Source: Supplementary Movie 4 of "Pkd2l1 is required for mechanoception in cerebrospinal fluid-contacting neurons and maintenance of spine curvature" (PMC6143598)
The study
The authors look at how cerebrospinal fluid moves in the central canal of the zebrafish embryo spinal cord, and at the cerebrospinal fluid-contacting neurons (CSF-cNs) that line the canal and reach into it with an apical extension. They use live imaging, mutants and electrical recordings.

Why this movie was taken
It is the wild-type recording, to be compared with mutants filmed in the same way. The embryo is Tg(pkd2l1:GCaMP5G), 24-26 h post-fertilization, so CSF-cNs carry the calcium sensor GCaMP5G (shown in grey, brighter when calcium rises). By the methods, it was embedded in agarose and paralysed with α-bungarotoxin; no stimulus is described. Single panel, spinning disk confocal, acquired at 4 Hz and sped up 5x. Many frames in the file are repeats. No clock is printed. Scale bar 20 µm.

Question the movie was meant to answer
What does the calcium signal in individual CSF-cNs do over time in a paralysed wild-type embryo, and does it differ between cells?

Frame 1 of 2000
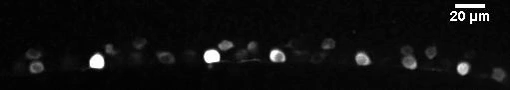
These are CSF-contacting neurons, GABAergic cells lining the central canal of the embryonic spinal cord. Each normally sends an apical extension into the fluid and, in other work, an axon that ascends the cord on the same side (PMC5428266). In other work, they respond to spinal bending (PMC4786674), and their channel Pkd2l1 passes so much current, about 200 pS, that one opening can make these small, high-resistance cells spike (PMC13623376). Calcium then enters and GCaMP5G brightens. With α-bungarotoxin blocking the neuromuscular junction, muscle contraction should no longer bend the cord, so the recording probes activity arising from the channel, the membrane or residual fluid flow.

About twenty somata lie in a loose row, some offset above it, probably the ventral and dorsolateral populations. The cells already differ. A tapered cell beside a small dim neighbour and a mid-row cell are filled with strong signal; the central cell next to the mid-row one is moderate, as is a pointed cell farther along, whose point lies along the cord where an axon could leave. Beyond it come a dimmer cell, the end cell's brighter neighbour and the dim end cell. Many others show a ring around a darker centre, as expected of sensor largely excluded from the nucleus. One frame cannot separate high calcium from greater expression or better focus; only changes within each cell will.

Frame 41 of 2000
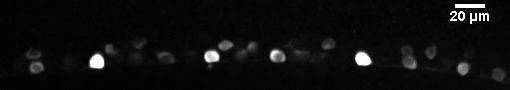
The pointed CSF-cN fires into a large calcium rise while its neighbours do not follow. It starts as a moderate ring, jumps to saturation within half a second (assuming four file frames per acquired image) and stays there for the remaining 1.75 s. That abrupt onset probably reflects a spike or burst opening voltage-gated calcium channels, perhaps triggered by Pkd2l1 opening. The plateau could be continued firing or slow calcium and sensor decay, and saturation hides any early decline. A faint process appears from its pointed end as the soma lights up, probably its axon, suggesting calcium rises there too.

Meanwhile the mid-row cell stays saturated for about 1.5 s, then dips, briefly recovers and begins to fade, and the process beside it weakens. The end cell's neighbour loses about a third of its signal. These two were therefore in calcium events at the start, not simply expressing more sensor. The central cell flickers up and down, probably with small events of its own. The tapered cell stays saturated, and most dim cells hardly change, so activity is not synchronous here.

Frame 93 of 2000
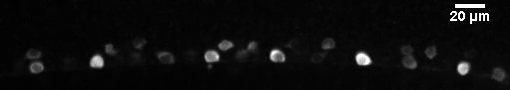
The tapered and pointed CSF-cNs hold the strongest calcium signals, but renewed entry interrupts one recovery. The tapered cell stays saturated for about 2.5 s (assuming four file frames per acquired image), then loses over a quarter of its signal in the last 0.75 s. The pointed cell dips clearly by 2 s, refills to saturation in the next quarter second, and starts to fall again only at the end. Slow sensor decay cannot produce a refill, so new spikes probably arrived. The falls probably reflect less calcium entry as pumps and buffers clear the ion, slowed by GCaMP5G's own decay.

Other cells keep different schedules. The mid-row cell, saturated at the beginning of the recording, falls to about half with only small later bumps. The central cell next to it makes two separate rises, peaking near 1 s and 2.25 s, and recovers between them and after. The end cell's neighbour brightens over the last second, after the end cell makes a slight rise. Most dim cells stay flat, so these staggered events look like cell-by-cell activity rather than a shared wave or common movement, though a common weak trigger is not excluded.

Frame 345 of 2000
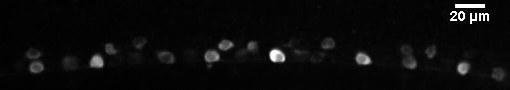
The same few CSF-cNs fire again and again over about 16 s (assuming four file frames per acquired image). The tapered cell saturates from about 1 to 4 s, falls to half its peak by 8 s, then saturates again for about 1.25 s near 14 s. The pointed cell saturates three times, to about 5 s, from 6.5 to 9.5 s, and near 14 s. In that last event the two cells, about 180 µm apart, rise within a quarter second of each other and fall together, although their earlier events were offset. This could be brief shared input or chance overlap. The central cell makes about ten smaller rises, each subsiding within a second or so, and ends the brightest. The mid-row cell, by contrast, makes only small rises and falls silent after about 10 s. Each cell probably spikes on its own when chance Pkd2l1 openings depolarize it, though this recording alone cannot show that.

Silence is not permanent either: a blurred, nearly invisible cell lights up and fades over about 8 s, and another brightens faintly at the end. The active cells lie mostly in the lower row, probably the ventral CSF-cNs if dorsal is up, while the offset upper cells stay nearly flat.

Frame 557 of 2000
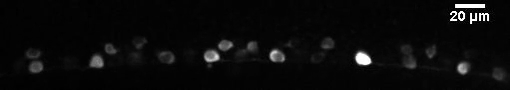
Each active CSF-cN keeps its own rhythm over this roughly 13 s (assuming four file frames per acquired image). The pointed cell stays quiet for about 9.5 s, its signal drifting down, then rises stepwise over 2.5 s and is full at the end. On the way up, its cytoplasm and pointed end outshine the nucleus, as expected if calcium enters across the membrane and most sensor lies outside the nucleus. The faint process at its tip brightens too, suggesting that its axon shares the rise. The stepped climb probably reflects repeated spikes summing.

The tapered cell saturates from about 6 to 9.5 s, makes one more brief rise, and recovers. The central cell makes several rises, one alongside the tapered cell's event and another alongside a step in the pointed cell while the tapered one falls. The end cell's neighbour has a single event of about 1 s. These changing pairings look more like chance overlap than common drive, though weak coupling remains possible. The mid-row cell stays silent for some 12 s and only begins to brighten in the last half second, so a cell can leave its active state and return. The blurred cells fade, and the upper cells remain nearly flat.

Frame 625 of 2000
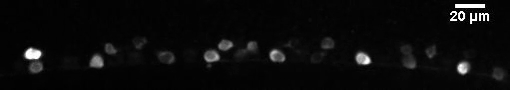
A nearly silent CSF-cN in the upper row abruptly joins in. It stays a dim ring for about 3.5 s, then saturates within the last 0.7 s (assuming four file frames per acquired image). Such a large, sudden rise probably reflects a burst of spikes opening voltage-gated calcium channels. Its dim baseline therefore meant low calcium, not too little sensor, and the upper cells are not uniformly quiet as they had seemed. The cell directly below it does not brighten, which argues against strong coupling or a local movement exciting both. Recovery would help exclude damage-related calcium loading.

The lower-row cells keep their own schedules. The one saturated at the start recovers over about 1.4 s, rises again within 0.7 s, then declines. Another peaks while that cell is low, and the thin process beside it briefly brightens, probably calcium entering its axon. A cell near the opposite end of the row climbs early and stays elevated longer.

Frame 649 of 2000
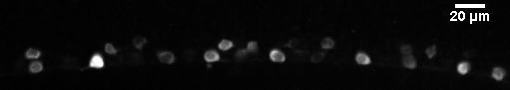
The upper CSF-cN that had just fired clears about four-fifths of its calcium signal within 1.5 s (assuming four file frames per acquired image). Its nuclear area darkens first, then its saturated cytoplasm falls steeply, though it still stands at about twice its resting level. This recovery favours a physiological transient, probably a brief burst that ended, over damage-related calcium loading. Clearance and slow sensor decay shape the fall, so it does not time the spikes. The cell directly below again stays flat, weakening any case for strong coupling.

The tapered cell climbs slowly for over a second and then jumps to saturation in the last quarter second; the end cell, at the opposite extreme of the row, jumps one sample earlier from a flat baseline. The cells between them, some 270 µm of cord, do not join strongly, and two are still declining; an upper cell beside the mid-row one brightens by only about a tenth. Chance overlap is therefore likelier than a spreading wave. A process of about 10 µm ending in a small swelling reappears at the tapered cell's base. It points opposite to the processes of the mid-row and pointed cells, whereas CSF-cN axons normally all ascend (PMC5428266), so it may be a second neurite rather than the main axon.

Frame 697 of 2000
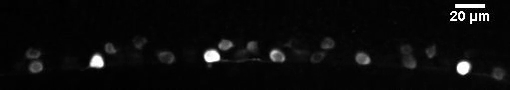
The mid-row CSF-cN moves from small calcium events to a large one. Its soma begins as a moderate ring, makes two modest rises with partial falls between them over about 2.5 s, then saturates within the last half second (assuming four file frames per acquired image). The modest rises favour the cytoplasm over the nucleus and are probably single or few spikes; the jump is probably a burst. A thin process along the cord, faint earlier, now lights up for nearly 30 µm, so calcium probably rises in its axon too. The upper cell almost touching it does not rise with it; its slight earlier brightening fades.

The end cell's first rise subsides within about 0.75 s, and a second, slightly larger one peaks at 1.5 s and is gone a second later. The tapered cell instead stays at or near saturation for 3 s, with a shallow dip at 2 s that refills. Since the sensor can fall as fast as in the end cell, that refill shows renewed calcium entry, probably continued firing. The end cell's bright neighbour climbs in two steps to saturation, the second as the end cell dims, further evidence against shared drive.

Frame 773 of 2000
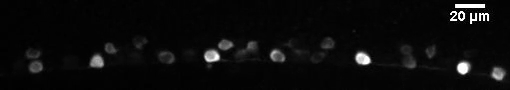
The pointed CSF-cN now goes from a small calcium event to a large one, as the mid-row cell did before. Its soma rises modestly, peaking at about 2.5 s, and falls back by 3.75 s (assuming four file frames per acquired image). It then nearly saturates within the last second, probably as a burst replaces one or a few spikes. Both rises are strongest in the cytoplasm at its pointed end, beside the dimmer nucleus. A process leading away from that end lights up for roughly 50 µm, probably its axon, though it runs toward other active cells that could own part of it.

The mid-row cell does not simply recover: it leaves saturation after about 1 s, saturates again at 2.25 s, drops, and rises once more at about 3.5 s, probably with successive bursts. The tapered cell holds near saturation for about 3.5 s and only then clears. The central cell has a single rise near 1.25 s that fades over the next 2 s. The end cell fires three times in the last 1.5 s, ending at its brightest, while its neighbour stays near saturation. The upper cells stay flat. Independent firing with occasional overlap still fits best, though shared input to a few cells is not excluded.

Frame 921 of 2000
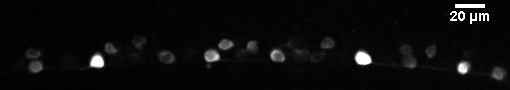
The active lower-row CSF-cNs differ in how they fire over about 9 s (assuming four file frames per acquired image). The pointed cell fluctuates just below saturation, then saturates by about 4 s and stays so to the end. The tapered cell instead makes four large rises, at about 1, 3, 7.5 and 9 s, falling close to its starting level between the second and third; the short process at its base brightens with them. Since the tapered cell can clear within about 3 s, the pointed cell's plateau probably includes sustained firing, though slower clearance could contribute. Its process also brightens repeatedly while the soma is saturated, which favours new spikes.

The mid-row cell makes repeated rises, two of them large, at about 5 and 7.5 s. The second begins together with the tapered cell's third rise and a slight rise in the central cell, so weak shared input remains possible, but mid-row and tapered cells soon part. The end cell also fires repeatedly, with at least three large rises and falls after the one in progress at the start. Its neighbour dips, refires, dips again and then saturates by 3 s before slowly sinking. The upper cells stay flat.

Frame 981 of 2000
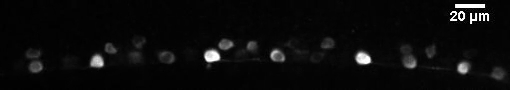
The tapered CSF-cN shows that its saturated state is maintained by renewed calcium entry. Its signal dips by about 0.5 s, refills within the next 0.5 s, holds for nearly 2 s, then falls steeply at the end (assuming four file frames per acquired image). The short process at its base brightens with the refill. Slow sensor decay alone cannot produce such a refill; probably a new burst arrived before the cell had cleared its calcium. The pointed cell's long plateau also ends, falling from about 2.5 s and then partly recovering, with its process dim.

The mid-row cell rises to near saturation within 0.5 s and stays high to about 2.5 s, then dips and rises again twice, so it too is probably firing repeatedly. The end cell briefly brightens as its bright neighbour dips, then fades as that neighbour nears saturation. A previously dim lower-row cell beyond the pointed cell brightens to about twice its resting level, fades within a second and starts to rise again. A process beside it brightens and dims with both rises, although the pointed cell is saturated throughout the interval before the first, so that stretch is probably its own axon. The upper cells stay nearly flat.

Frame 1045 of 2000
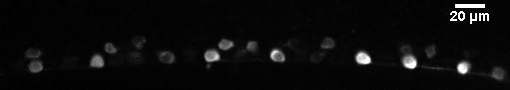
The lower-row CSF-cN beyond the pointed one, which had shown only modest rises, now produces a large calcium event. It peaks slightly at about 1 s, fades to a dim ring over the next 2 s, then nearly saturates within the last half second (assuming four file frames per acquired image), probably as a burst follows weak firing. Calcium signal is strongest in the cytoplasm on the side where a process leaves. That process dims with the soma and then brightens with it over at least 25 µm, yet it stays fainter while the next cell along is near saturation. This strengthens the case that it is the first cell's own axon; part of the longer process earlier tied to the pointed cell may belong here too. The upper cell touching this soma stays flat.

The pointed cell recovers to a moderate level, fires once at about 2.25 s, and jumps again in the same sample as its neighbour's burst. The tapered cell nearly saturates at 1 s and then sinks for 3 s, while the mid-row cell falls and makes two medium rises. With the upper cells quiet, staggered, cell-specific firing still fits best, though weak input shared by two neighbours remains possible.

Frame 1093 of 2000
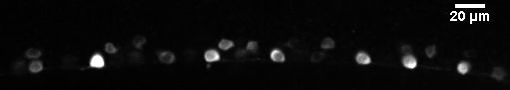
The tapered CSF-cN again passes from a small calcium event to a large one. Its signal rises modestly over the first 1.25 s, sinks for about a second, then jumps to saturation within the last 0.75 s (assuming four file frames per acquired image). The short process at its base brightens faintly with the small rise and clearly with the large one. The small event had subsided before the jump, so the jump probably reflects a new burst rather than slow summation. Its nearby upper neighbour stays flat.

The cell beyond the pointed one does not just clear its burst: it sinks by 2 s, then brightens again in the last 0.75 s, and its process dims and brightens with it, probably a second burst and further support that the process is its own. The pointed cell falls from near saturation within about 0.75 s and makes a small rise in the same sample as the tapered cell's jump. The central cell has a brief rise at 2 s, close to one in the mid-row cell, and the end cell's neighbour peaks, then declines. Overlaps are thus frequent when several cells are active, and the partners keep changing, which favours chance over common drive.

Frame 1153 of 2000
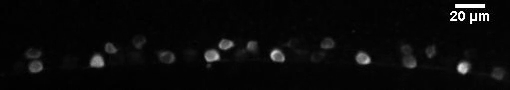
The tapered CSF-cN ends its burst and starts to clear calcium. Its soma stays saturated for nearly 2 s, drops sharply within the next 0.6 s, then declines more slowly without refilling (assuming four file frames per acquired image), so firing has probably stopped or thinned out. The short process at its base fades while the soma is still saturated. A thin process, with more membrane per volume, may clear calcium sooner, but saturation could hide an equally early fall in the soma.

The cell beyond the pointed one fades from bright to a dim ring over about 2.5 s, and its process dims with it. The mid-row cell makes one rise at about 0.5 s and then recovers fully over the next 2.5 s. Meanwhile the end cell's bright neighbour rises to near saturation at about 1.75 s and recovers within a second. The pointed cell, after sinking to its low, makes a small rise at 2.75 s, and the upper cell beside the mid-row one brightens by less than a tenth at about 3 s. The other upper cells stay flat. Recovery, like onset, is therefore timed cell by cell.

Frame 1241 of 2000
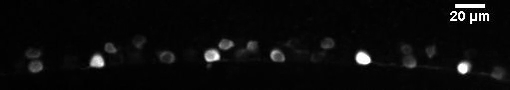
The pointed CSF-cN repeats the small-then-large sequence. Its signal dips, makes two modest rises at about 2.25 and 3.75 s, each ebbing within a second and the first strongest in the cytoplasm at its pointed end, then saturates within the last 0.9 s (assuming four file frames per acquired image). Because the small rises had subsided, the jump probably reflects a new burst rather than summation. As it fires, a process running from its pointed end past the next lower-row cell brightens, while that cell stays dim. This favours the pointed cell as owner of an axon that passes alongside its neighbour's, although the bright cell farther along could contribute.

The end cell brightens briefly alongside the pointed cell's first small rise, just after its neighbour has climbed to saturation, while the tapered cell is at its lowest. The tapered cell then refills in steps over about 2 s, its short basal process reappearing. The mid-row cell, silent until then, rises in the last quarter second with the pointed cell's burst, so weak input to a few cells remains possible, but the central cell fades and the upper cells show no new rise.

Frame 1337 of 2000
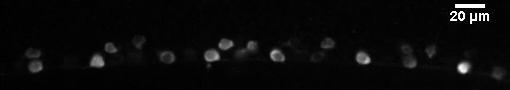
The most active CSF-cNs mostly clear calcium over about 6 s (assuming four file frames per acquired image), but with refiring and not together. The pointed cell stays saturated for about 1.5 s, falls most steeply between 3 and 4 s, makes one more rise at 4.5 s, then declines. Its pointed-end cytoplasm stays brighter than the nuclear area, probably because most sensor lies outside the nucleus, though residual local calcium could add to this. The process leaving that end stays visible while the cell is saturated, even as the end cell's bright neighbour dims, and is faint when that neighbour recovers. This strengthens its assignment to the pointed cell.

The tapered cell climbs to saturation at about 1.25 s, its short basal process brightening, falls by 2.75 s, partly refills by 4 s, and fades only then. The mid-row cell fires a large event that nearly saturates at 0.75 s and is mostly gone a second later. The end cell's neighbour dips by 2 s and rises again twice, probably from renewed spiking. The upper cells stay flat, so firing and recovery remain cell-specific, though a brief shared input near the first peak is possible.

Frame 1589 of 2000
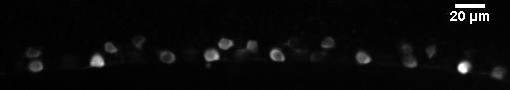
The tapered and mid-row CSF-cNs take turns producing large calcium events over nearly 16 s (assuming four file frames per acquired image). The tapered cell makes a brief rise at about 2.3 s and has sunk back by 4.75 s, when the mid-row cell is close to saturation. By about 8 s the mid-row cell has partly cleared and the tapered cell is saturated. A faint process beside the mid-row cell brightens with its soma, probably its axon.

The tapered cell then stays saturated for about 6.5 s, its longest plateau so far since recovering from the start, and falls steeply only after 13 s. During the plateau its short basal process, which is not saturated, brightens and dims several times. Since the process can fade while the soma is full, these repeats favour renewed bursts over slow clearance as the cause of the plateau.

The pointed cell shares the tapered cell's brief early rise but not its large one, and is quiet from about 8 s. The end cell's neighbour rises alongside the mid-row cell's large event, again during the tapered plateau, and once more as that plateau ends. The upper cells stay nearly flat. Independent bursting still fits best, though weak shared input to a few cells remains possible.

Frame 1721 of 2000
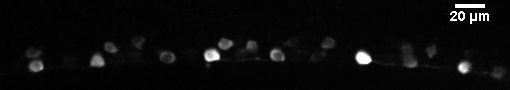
Several long-quiet CSF-cNs join in over about 8 s (assuming four file frames per acquired image). The lower-row cell between the tapered and mid-row cells, usually a dim ring, makes two rises by 1.75 s and a larger one at 3 s. It starts as the tapered cell makes a clear rise of its own, and its largest rise peaks in the same sample as one in the cell beyond the pointed one, some 160 µm away, whose process brightens too. No cell between those two brightens, arguing against a travelling wave.

The pointed cell rises modestly by 5-6 s, slips back, then saturates at about 7.5 s; the mid-row cell, 100 µm away, makes slight rises at the same times and a large one about 0.75 s after the pointed cell's burst. Bursts probably followed a few spikes. In that same last sample the cell directly below the upper one that fired earlier, flat until now, brightens by nearly half. Occasional shared input is possible, but so many active cells will also overlap by chance.

Processes brighten beside the pointed and mid-row cells, so calcium probably rises in both axons. The end cell's neighbour clears, refires and falls again. The central cell hardly changes and the upper cells stay nearly flat.

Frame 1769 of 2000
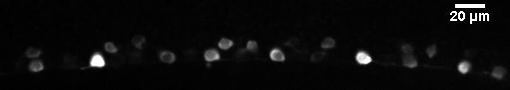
The previously silent CSF-cN below the upper cell that fired earlier now shows two separate calcium events: it loses most of its first rise within a second, fires again at 1.25 s, and is back near rest by 2.5 s (assuming four file frames per acquired image). Its long dimness therefore meant inactivity, not a dead or unlabelled cell.

The tapered cell again goes from a small event to a large one, both phases inside 3 s. Its soma dips, rises modestly at about 1 s, is back near its low by 2 s, then climbs to saturation over the last second. Since the small rise had subsided, a new burst probably drives the climb. The short process at its base reappears over at least 6 µm as the soma brightens.

The pointed and mid-row cells, which had just fired one after the other, now part. The mid-row cell starts falling at once and is near rest by 1.5 s, whereas the pointed cell is saturated for about 0.5 s, falls by 1.25 s and recovers alongside the tapered cell's burst. The central and end cells rise slightly at that moment too. Any shared input was brief, and each cell probably sets how long its own event lasts. The upper cells stay flat.

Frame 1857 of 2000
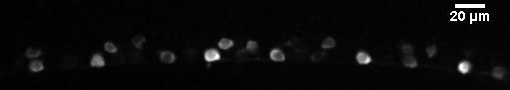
The tapered CSF-cN's burst ends and its calcium clears over about 5.5 s, interrupted once (assuming four file frames per acquired image). Its soma stays saturated for about 1.75 s, falls most clearly between about 2.7 and 3.5 s, rebounds partly at 4 s, then sinks to near rest, so firing has become sparse rather than stopping at once. The short process at its base fades during the saturated phase, as in an earlier burst. The repetition fits faster clearance in a thin process, but saturation could still hide a simultaneous fall in the soma.

As this cell recovers, the mid-row cell builds in small steps and ends bright, probably through a few spikes adding up. The pointed cell peaks at 0.75 s, as the central cell makes a slight rise, and has fallen by about 2.25 s. It then rebounds twice, and the first rebound peaks in the same sample as the tapered cell's, at 4 s. The end cell's neighbour climbs slowly over the same seconds. Weak shared input remains possible, though the cells differ in what follows. The upper cells stay flat.

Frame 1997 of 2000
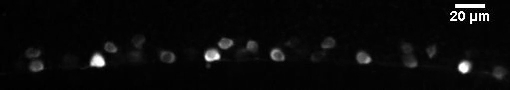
The tapered CSF-cN builds one more large calcium event over nearly 9 s (assuming four file frames per acquired image), this time in steps with only shallow ebbs. Its soma brightens by about 1.5 s, comes close to saturation by 2.5 s, dips and fills at 3.5 s, probably as spikes add up. The short process at its base brightens at each step. The soma then dims only slightly by the end; since it has cleared in about 3 s before, firing probably continues.

The mid-row cell starts with a large event of its own, near saturation at 0.5 s, when the tapered cell is at its lowest; it falls by 2 s, makes small rises, and fires strongly again at 8 s. The end cell's neighbour peaks early, sinks to its low by about 2.7 s as the tapered cell climbs, then refires twice. The pointed cell makes two small rises in the first 3 s and then falls silent. The upper cells stay nearly flat.

Over the whole recording, a few mostly lower-row cells fire repeatedly on their own schedules in a paralysed embryo, which fits cell-intrinsic excitation with at most weak shared input. Whether Pkd2l1 starts these events needs the mutants.

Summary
CSF-contacting neurons are small, high-resistance cells in which, by other work, a single Pkd2l1 opening can lead to spiking (PMC13623376). Spikes probably admit calcium through voltage-gated channels, which GCaMP5G reports. Over about 125 s (500 distinct images at 4 Hz), seven lower-row cells, probably ventral, fired repeatedly. Large rises usually took about 0.5-3 s and recovery one to several seconds, shaped by clearance and sensor decay. Cells switched between active and quiet periods: the mid-row cell was silent from about 16 to 34 s, the central cell fired often until about 35 s and rarely after 72 s, and the pointed cell was silent from about 93 to 104 s. Rare firers included an upper, probably dorsolateral, cell with one large transient at 39 s, four-fifths cleared by 40.5 s and back to rest by about 45 s; the cell below it, with two events at 107.5 and 108.75 s; and a ring-shaped lower cell near 100-104 s. Plateaus sometimes refilled, as at 58-61 s, implying renewed calcium entry. Processes of several cells, probably axons, run the same way along the cord and brighten with their somata; the tapered cell's short process points the other way.

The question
Largely answered for this embryo. Calcium rises and falls spontaneously in individual CSF-cNs under α-bungarotoxin, and cells differ in rate, duration and active period. The same somata change from dim to bright and back (frames 1, 625, 981, 1337, 1997), so expression alone cannot explain it. Onsets in the seven active cells coincide no more often than in time-shifted traces, in a test that would detect about one in ten shared onsets. Flat cells may be silent, out of focus or below detection. Saturation hides amplitudes, and calcium does not count spikes. In the companion pkd2l1 and cfap298 mutant movies nearly all cells vary far less, which supports dependence on the channel and on cilia-related function, but these are single embryos with higher background.

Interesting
First, small rises often preceded large ones (frames 649-773, 1045-1093, 1153-1241, 1721-1769). But small rises are so common that large events starting from low signal followed one in only about 17 of 31 cases, no more than expected. Priming of bursts is therefore not supported; cell-attached recording with unsaturated imaging would test it properly.

Second, some distant cells fired within a sample or a second of each other: tapered and pointed at 19 s, ring-shaped cell and the cell beyond the pointed one at 102 s, pointed then mid-row and the newly active cell at 106.5-107.5 s. Since overall coincidence is at chance level, confidence in coupling is low. Longer recordings and synaptic or gap-junction block would test it.

Third, the tapered cell's short process faded while its soma stayed saturated (1093-1153, 1769-1857) and brightened repeatedly during the 6.5 s plateau (1337-1589). It may report bursts that somatic saturation hides, with faster clearance in a thin process. Confidence is moderate. Lower gain, a faster sensor and a structural marker would test this and show whether it is an axon.

